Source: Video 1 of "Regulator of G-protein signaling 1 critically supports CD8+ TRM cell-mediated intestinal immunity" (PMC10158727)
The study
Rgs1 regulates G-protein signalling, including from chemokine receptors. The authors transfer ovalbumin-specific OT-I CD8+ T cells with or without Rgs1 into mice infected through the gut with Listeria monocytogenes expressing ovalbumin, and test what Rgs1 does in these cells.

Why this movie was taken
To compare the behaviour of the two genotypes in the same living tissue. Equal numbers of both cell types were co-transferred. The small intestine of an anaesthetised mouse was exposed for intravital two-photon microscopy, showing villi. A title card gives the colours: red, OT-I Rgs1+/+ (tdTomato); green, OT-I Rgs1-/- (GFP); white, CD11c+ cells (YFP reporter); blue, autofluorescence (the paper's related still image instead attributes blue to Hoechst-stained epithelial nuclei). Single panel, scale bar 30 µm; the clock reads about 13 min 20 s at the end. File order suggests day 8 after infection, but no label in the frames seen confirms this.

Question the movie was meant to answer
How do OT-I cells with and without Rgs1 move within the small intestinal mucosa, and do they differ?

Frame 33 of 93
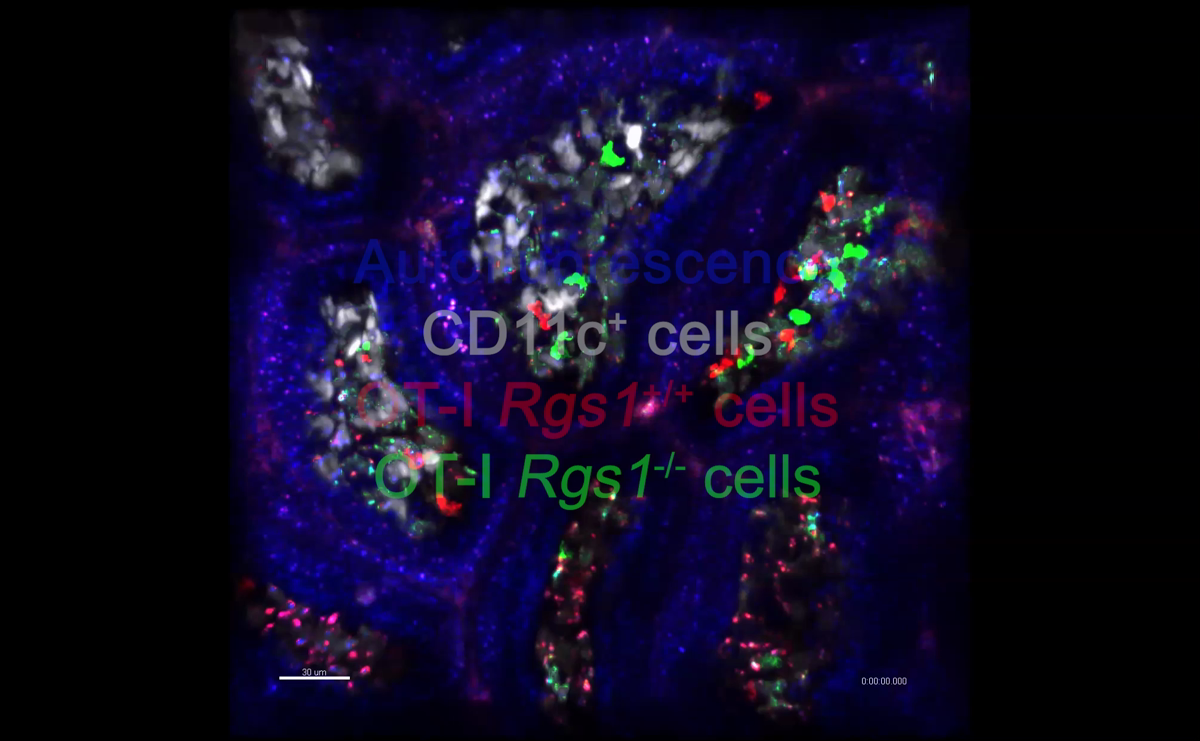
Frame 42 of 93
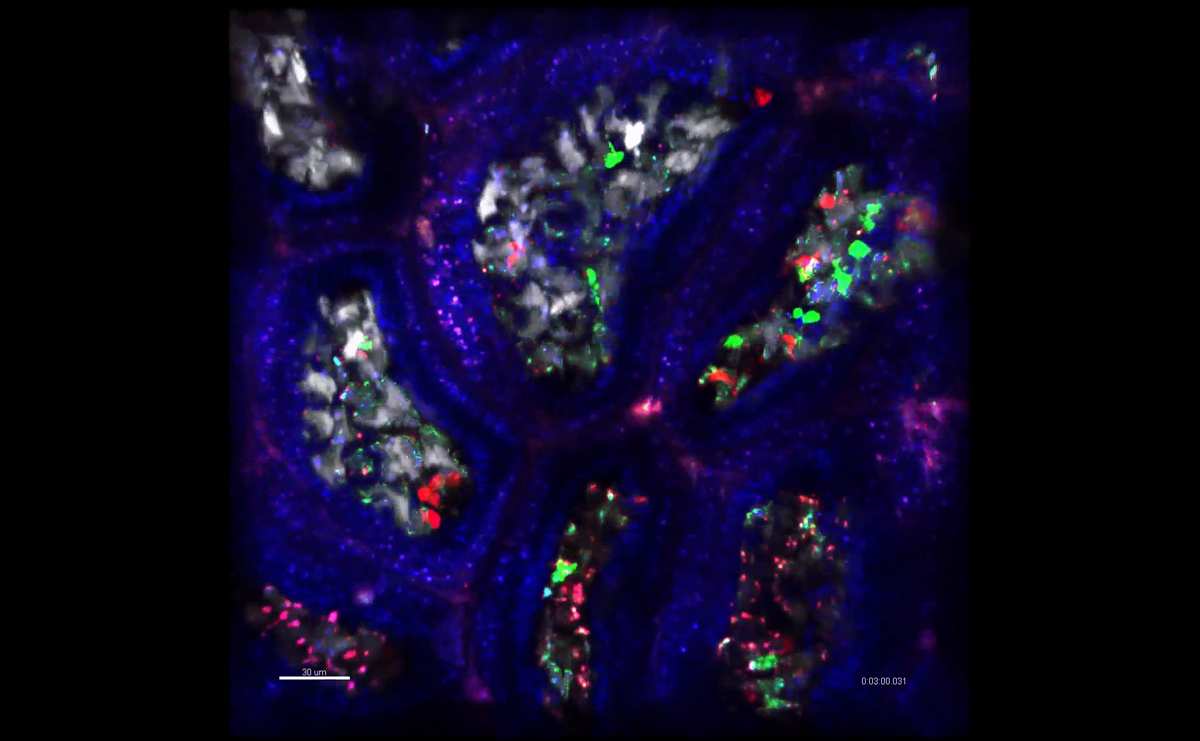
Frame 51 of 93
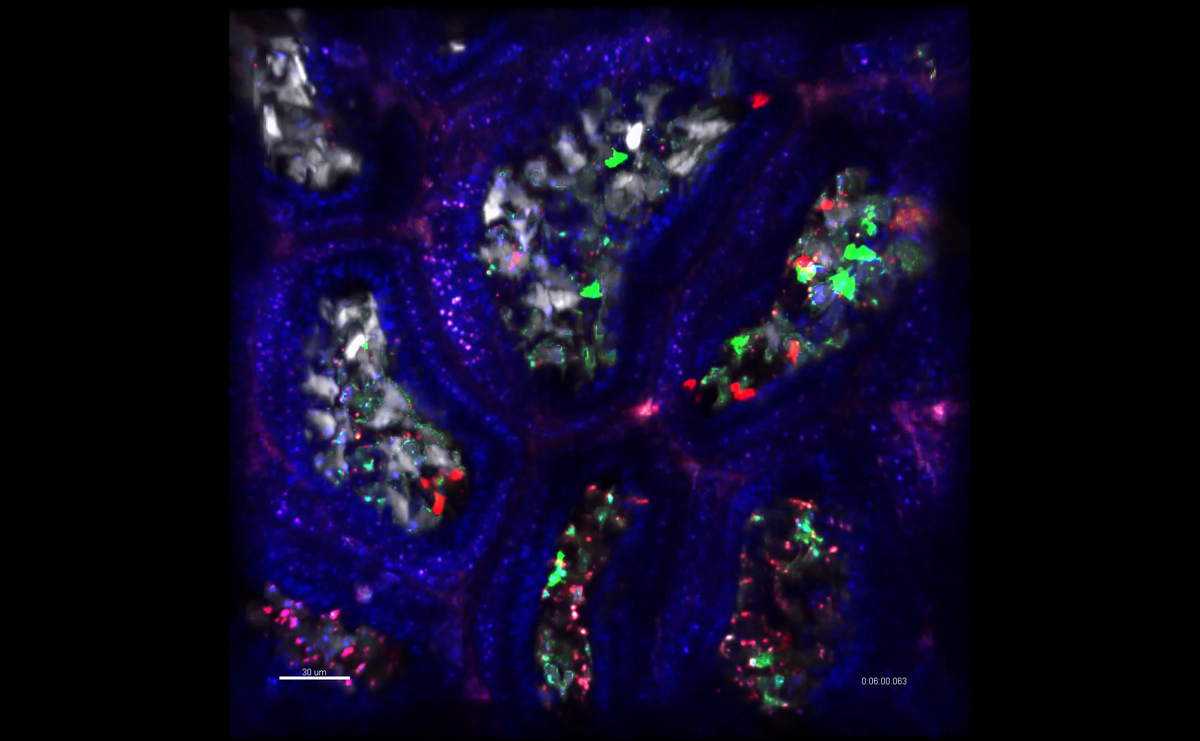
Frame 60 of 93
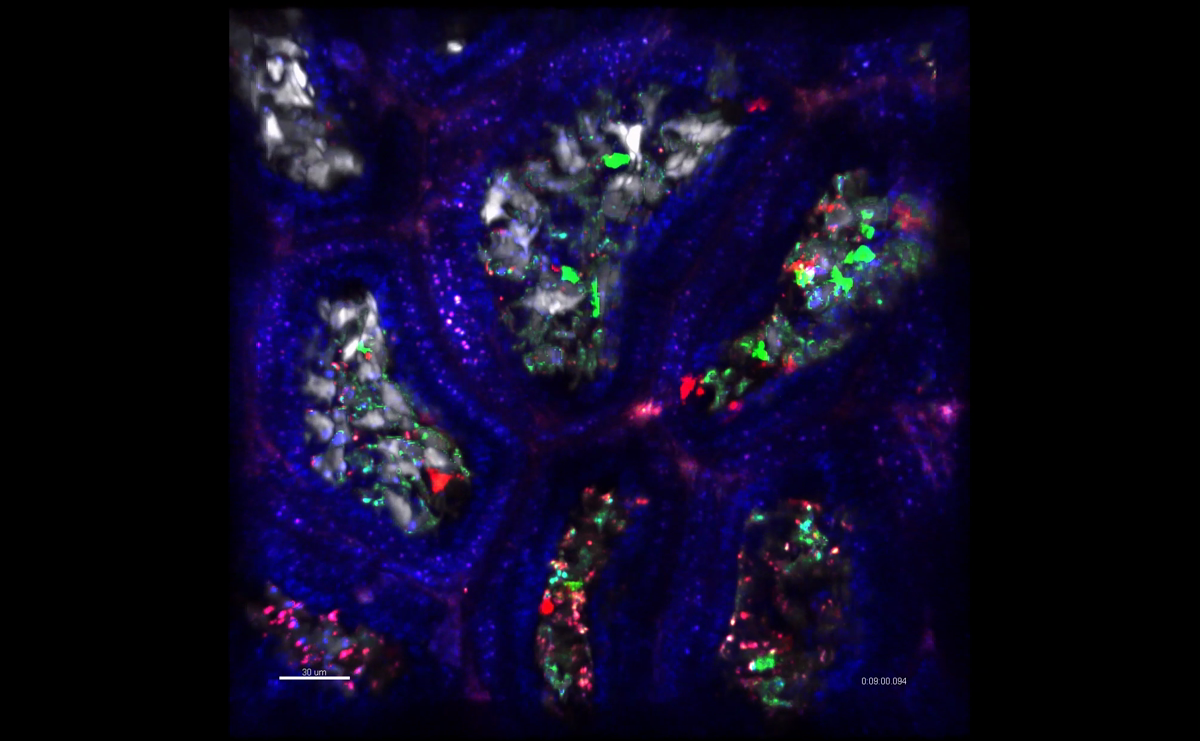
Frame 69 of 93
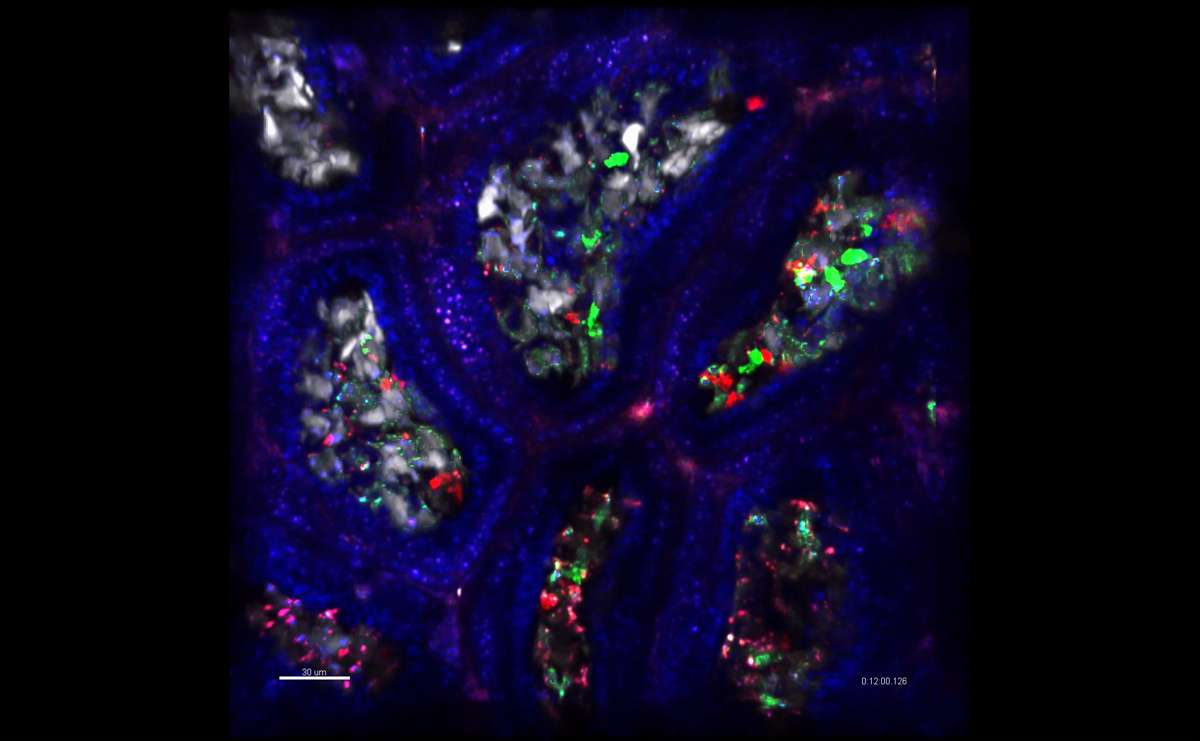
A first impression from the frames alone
The T cells that venture to or past the epithelial border all appear to be Rgs1+/+. Seen: a rounded Rgs1+/+ cell sits just beyond the large core's tip throughout. An Rgs1+/+ profile appears beyond the crowded villus's tip, enlarges and then rejoins the core. Another flattens along the base of the epithelium, and a blurred one lies on the left core's flank. Rgs1-/- cells run just inside the border in the large villus, but I see no clear whole Rgs1-/- cell outside a core. Inference: Rgs1 could favour entry into or residence in the epithelium, where longer Gαi signalling in its absence might hold cells toward lamina propria chemokines. The summary compared only speed and arrest, so a difference in compartment could be missed. Few cells, one plane and reddish epithelial background make chance plausible.

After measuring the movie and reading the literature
Few T cells beyond villus core, probably chance
In one movie the two to four T cells seen at or beyond the edge of the villus core are all of the normal type, but the paper's own cell counts show that T cells lacking Rgs1 also reach the gut lining, so a genotype rule is not supported.

The question is whether the CD8+ T cells that reach or cross into the gut epithelium are selectively those with Rgs1. The decisive tests, an epithelial stain with 3D counts in several mice and a fluorophore swap, cannot be run on these files.

What is seen in Video 1 largely matches the description. A compact red (Rgs1+/+) cell stays about 12 µm beyond the large core's tip in 38 of 38 frames, moving little more than tissue jitter. A second red profile emerges at the crowded villus's tip at frame 48, reaches about 13 µm outside at frame 57 and has rejoined the core by frame 62. Two more red cells lie on the border. No whole green (Rgs1-/-) cell lies outside a core, although a pasted green cell was recovered 156 of 156 times.

The genotype rule does not follow. With a fixed luminal spot removed, 3 of 17 red and 0 of 15 green tracks go beyond the edge (p=0.23); across six core masks p runs from 0.49 to 0.046. One result goes against my reading: red tracks lie nearer the edge under every mask (p=0.0017-0.017). These tracks are fragmented, clumped and from one field, so I read this as where a few cells happened to sit. The movie is also a rendered stack, so depth could displace a cell.

Video 2, day 30 with stained nuclei, shows Rgs1-/- cells over packed, apparently epithelial nuclei. A count that first suggested a reverse trend did not survive other thresholds (p=0.065 to 1; Mann-Whitney 0.32-0.46). It therefore shows no robust difference, not the opposite one.

The paper's flow cytometry weighs most. On day 8 the knockout-to-wild-type ratio was about 0.80 in epithelium and 0.68 in lamina propria (n=26); after LCMV-OVA, about 0.73 and 0.67 (n=15). Knockout cells are significantly fewer in both compartments on days 7 and 8, so there is a shortage in the epithelium, but not one specific to it. Uninfected chimeras show no CD8αβ difference in the epithelium. The authors show this field in Fig. 4E without scoring position.

I conclude that the cells are real but that the rule is most likely small-number chance (about 82%, inference). Compartment and cause remain untested in the images. A subtle day-8 effect on depth or excursions is not excluded. The nearest known work is the source paper; beyond it only the positions of two to four cells are left.

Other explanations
A. Rgs1 favours entry into or residence in the epithelium (about 6%). For: all outside cells are red; red nearer the edge; fewer knockout epithelial cells. Against: equal or larger deficit in lamina propria; no difference in uninfected chimeras, where CD8αβ epithelial cells and CD69+CD103+ fractions match (Fig. 2); Video 2. B. Depth rendering (about 25% for at least one cell, compatible with chance): movies are volume renderings of stacks, so a lamina propria cell at another depth can look outside. This does not by itself favour red, and it also limits Video 2. C. Fluorophore or display bias (about 8%): against, planted green recovered 156/156; no swap exists, so GFP/YFP separation bias is untested. D. The tip object is a dead cell or debris (about 15% for that object): stationary within jitter; against, it changes shape and has cell size.

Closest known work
PMC10158727 (source, opened; nearest known): same cells, tissue and day, both compartments counted by flow; Rgs1-/- reduced in both. What is left beyond it: only the unscored image positions of 2-4 cells. PMC10449822 (opened; keyword search for Rgs1, intravital and retention gave no match; abstract): low CCR9 in CD4+CD8αα+ epithelial T cells; another receptor and lineage. Seen in search only: PMC4405207, RGS1 restrains CXCL12-driven migration of human plasmacytoma cells and plasmablasts; PMC4374153, RGS1 reduces macrophage chemotaxis. The searches returned no image-based study of Rgs1 and epithelial position of T cells.

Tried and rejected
Video 2 'reverse trend' withdrawn: 5/12 green against 1/14 red (p=0.065) at one threshold becomes 6/12 against 5/14 (p=0.69) or 1/12 against 0/14 (p=0.46) at others. Object count of 54 red against 0 outside rejected as pseudo-replication. First core mask included islands over luminal debris; mask dependence then tested with six masks, three from a median of the red/green minimum. Left-flank box count contaminated by debris about 22 µm out, so that cell rests on viewing. Green insensitivity tested and rejected by planting. No repeated frames; larger frame changes near 49-50 and 62-66 do not create the outside cells.

